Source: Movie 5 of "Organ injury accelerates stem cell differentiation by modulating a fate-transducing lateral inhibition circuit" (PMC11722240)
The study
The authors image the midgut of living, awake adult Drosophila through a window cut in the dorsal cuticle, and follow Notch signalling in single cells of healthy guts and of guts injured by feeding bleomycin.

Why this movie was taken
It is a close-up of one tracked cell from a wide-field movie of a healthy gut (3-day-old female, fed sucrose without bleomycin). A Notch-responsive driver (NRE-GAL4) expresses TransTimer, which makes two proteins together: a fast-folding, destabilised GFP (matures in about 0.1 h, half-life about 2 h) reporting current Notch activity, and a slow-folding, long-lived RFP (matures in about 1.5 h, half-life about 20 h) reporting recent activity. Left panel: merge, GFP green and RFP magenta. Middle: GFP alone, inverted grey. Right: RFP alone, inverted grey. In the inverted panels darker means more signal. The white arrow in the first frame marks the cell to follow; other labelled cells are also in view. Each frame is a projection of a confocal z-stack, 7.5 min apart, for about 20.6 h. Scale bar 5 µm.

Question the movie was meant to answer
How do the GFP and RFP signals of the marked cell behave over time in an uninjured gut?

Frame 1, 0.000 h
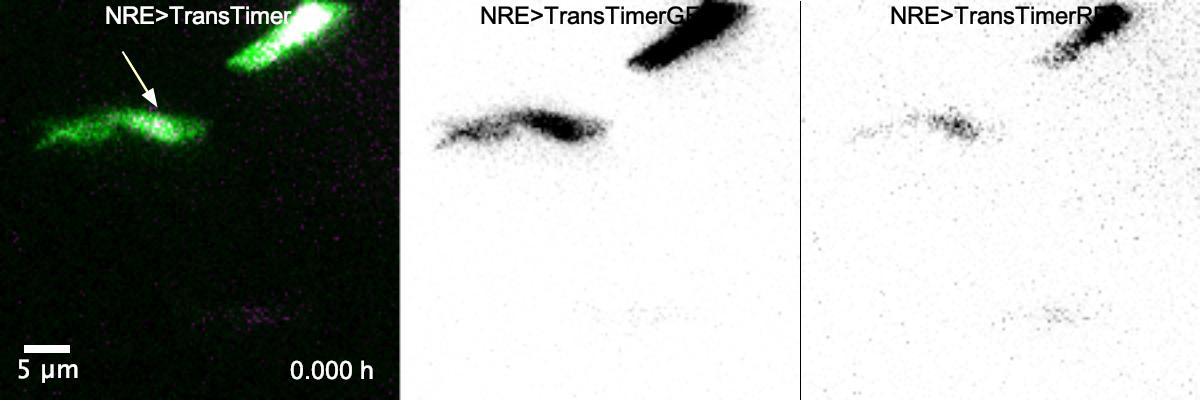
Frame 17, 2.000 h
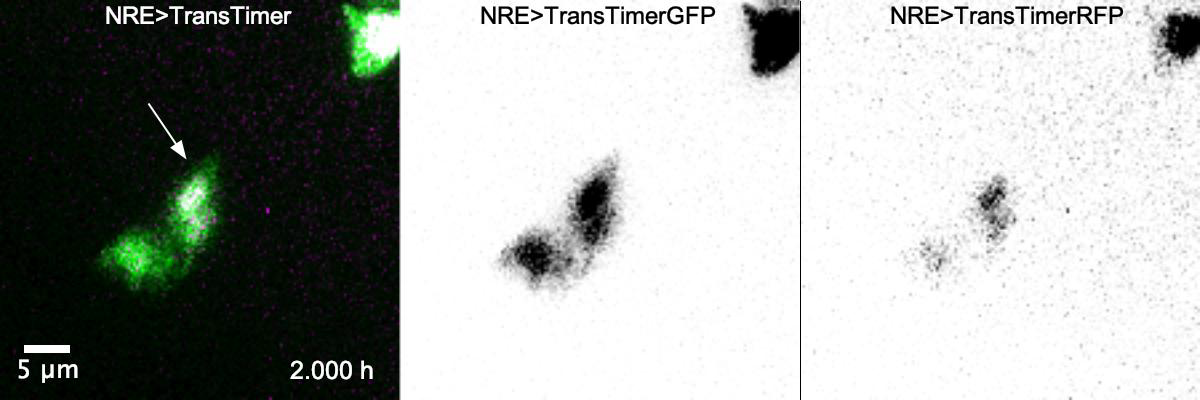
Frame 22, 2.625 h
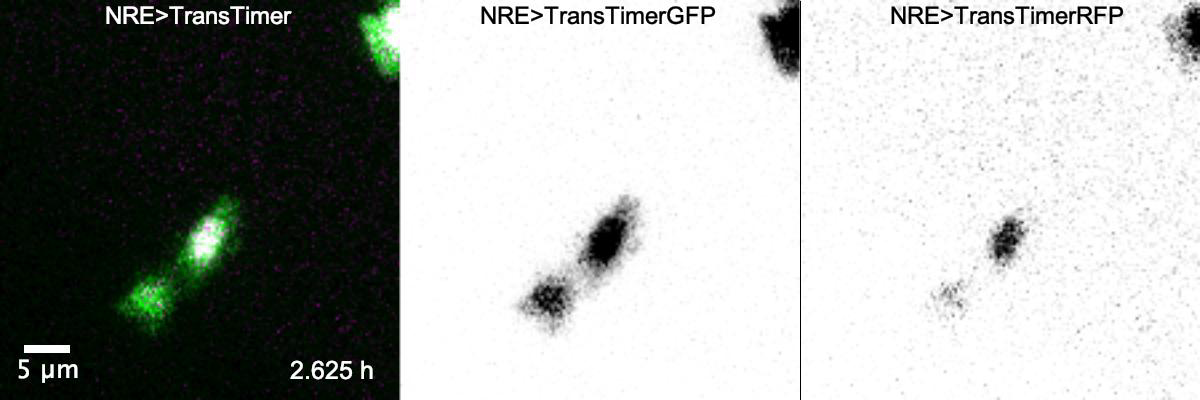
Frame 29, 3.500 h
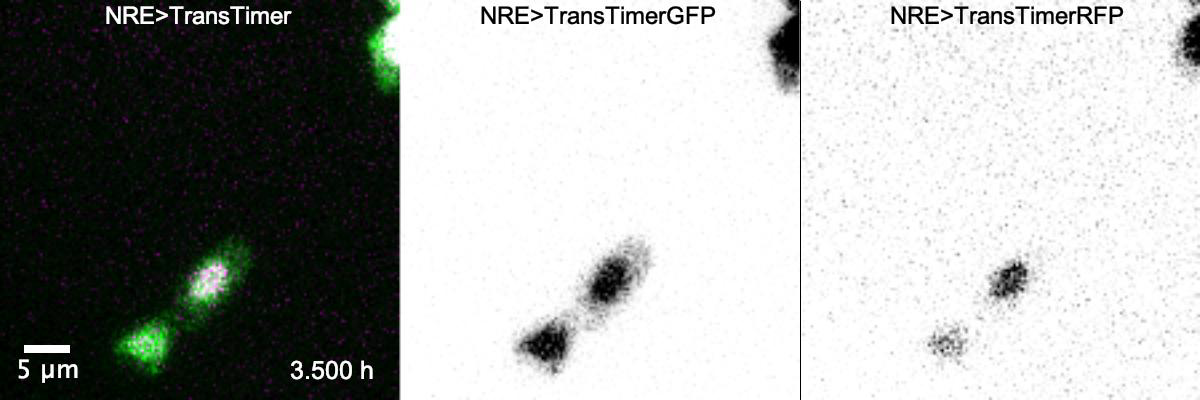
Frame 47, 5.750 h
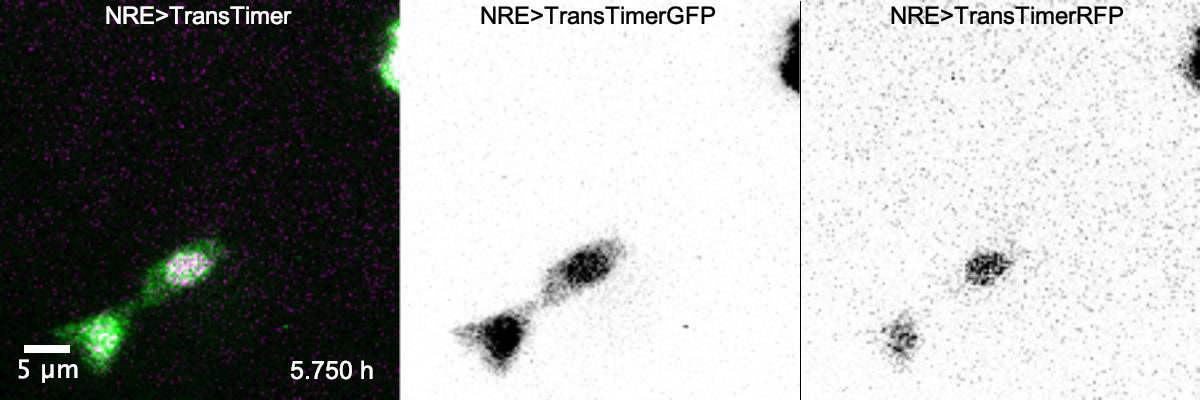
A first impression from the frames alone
Two adjoining Notch-responsive cells swap rank: one declines while the other rises. Frames: at 0-2 h the marked cell leads in both reporters. The partner's GFP overtakes it at about 4-6 h and its RFP by about 10-13 h. By 15.9 h the partner is dense in both reporters and the marked cell is pale in both. The order, GFP first and RFP hours later, is what TransTimer should show for rising output. Established: the usual model has one Delta-high stem cell beside one Notch-on enteroblast. Inference: two Notch-on neighbours with opposite trends could be siblings whose mutual signalling resolves late, an older and a younger enteroblast, or a partner driven by an unlabelled Delta cell. Uniform bleaching is unlikely, because the partner's RFP rises under the same illumination, but tilt and depth could enlarge the apparent crossover.

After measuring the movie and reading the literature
Neighbouring gut cells: one Notch signal falls, other rises
In one pair of neighbouring cells in one healthy fly gut, both responding to Notch, the cells trade places in brightness over 16 hours, most simply because an older cell is fading while a younger one next to it builds up signal.

The decisive tests, a Delta reporter, a lineage mark, a constant nuclear standard and depth-corrected stacks, cannot be run on this film. What follows describes one pair of cells in one gut, and its cause is inferred.

Fly stem-cell daughters that switch Notch on become enteroblasts, raise their Notch output, hold it, and lose it as they mature into enterocytes. Movie 5 was shown as the falling phase. The first reader noticed that the neighbouring cell does the opposite.

The pixels bear this out to 15.9 h. The marked cell's GFP falls about threefold, while its RFP rises until 4-7 h and then declines. The partner's RFP rises about tenfold on the display scale and its GFP roughly doubles, to saturation. GFP ranks cross at 4-5 h and RFP ranks at about 11 h. Wide-field Movie 1, the same recording, shows the same hue exchange.

Depth is a serious confounder. After 16.0 h the partner vanishes in both colours and returns at 20 h, which a 20-hour RFP cannot do; Movie 1's visible gut shrinks over those hours. An early GFP jump coincides with the tissue turning. The size of the crossover is therefore untrustworthy. Its direction is better supported: the reporters cross hours apart, and the authors' volumetric trace confirms the marked cell's fall. A matched-brightness test is mixed: at equal GFP, partner RFP is higher at the end than at the start, but the few frames at 4-9 h show no increase and the late ones are depth-dimmed.

The smoothed GFP/RFP ratio does not swap; the partner's stays higher, although display clipping exaggerates it early. This favours staggered cells, a younger enteroblast beside an older one, over exchanged fates. Mutual signalling or a hidden Delta cell remains untested. In the only other measurable close-up pair, Movie 4, a fading cell sits beside a sustained one and is never brighter (0 of 165 frames). My wide-field survey failed, so frequency is unknown.

Fig. 4h plots the marked cell only; no partner trace was found in the figure or the passages read. Staggered enteroblasts are already in print: FlyVAB followed one cluster in which one enteroblast matured while the other's Notch reporter climbed, and a young-gut cluster with one rising and one falling. Earlier work from this laboratory saw asymmetric activation in 1 of 18 sibling pairs. What remains new is fine time resolution and a dual-timer reporter on one pair: real but modest.

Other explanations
1. Tilt or depth makes most of the crossover: about 0.13. For: depth demonstrably removes the partner after 16 h; GFP and RFP flicker together within each cell (residual r 0.87 and 0.91); the cells co-fluctuate weakly (r 0.35); the 1.5-2.1 h jump coincides with turning. Against: a 14-h trend, reporters crossing about 6 h apart, changing GFP/RFP, and the authors' 3D-spot trace confirming the marked cell's fall. No independent trace exists for the partner.
2. Reciprocal Notch-Delta signalling, or siblings resolving late: about 0.12. For: neighbours (centres 9-13 um apart after 2 h; contact itself not resolved), opposite trends. Against: both are Notch-on from frame 1; in the source's fixed healthy guts 86% of NRE-high cells are Delta-negative; Movie 4's neighbours diverge without a swap. Untested.
3. An unlabelled Delta-positive stem cell drives the partner but not the marked cell: compatible with the best explanation as its cause; FlyVAB reports such contact dependence. Untested.
4. Photobleaching: about 0.01; partner RFP rises in the same field.
5. Cell identity swap in tracking: about 0.02; the two are separable and keep their arrangement from frame 15.
6. Remainder (about 0.02): other identities, for example enteroendocrine precursors.

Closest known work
PMC8546075 (FlyVAB, 2021; opened in passages) is nearest. Aged hyperplastic gut: in an EB-ISC-EB cluster EB1 becomes an enterocyte while EB2's Notch reporter rises dramatically and EB2 then matures. Young gut: in an ISC-EB-EB cluster EB6 rises while EB5, detached from the stem cell, falls. Same: neighbouring enteroblasts with opposite or staggered Notch trends. What is left as new here: 7.5-min sampling, a dual-timer reporter and a visible rank crossover, in one pair.

PMC6277200 (2018, same laboratory; opened in passages): live Notch reporter in 18 sibling pairs; 1 showed asymmetric activation; no Notch-on/Notch-on exchange in passages read.

PMC6660218 (TransTimer, 2019; opened in passages): reporter principle and gut heterogeneity; no live neighbour pair in passages read.

PMC11722240 (source; opened in part): single-cell phases.

PMC11889619 and PMC6523041: search abstracts only, not opened.

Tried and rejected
First tracking pass misplaced cells in some frames before 14; re-seeded. First Movie 4 tracker jumped to a third cell at 1.5-6 h; redone. Wide-field pair survey of Movie 1 failed: frame 1 detections were dominated by the drawn outline, later frames gave 0-2 pairs with clipped colour, and the script stopped on a blank frame; it is not evidence about frequency. Partner GFP after 4 h rejected as a rate (saturation). Partner signal after 16.0 h rejected as biology (depth). Area as a maturity test is weak, because both cells enlarge. Searches for pair models found no closer paper.

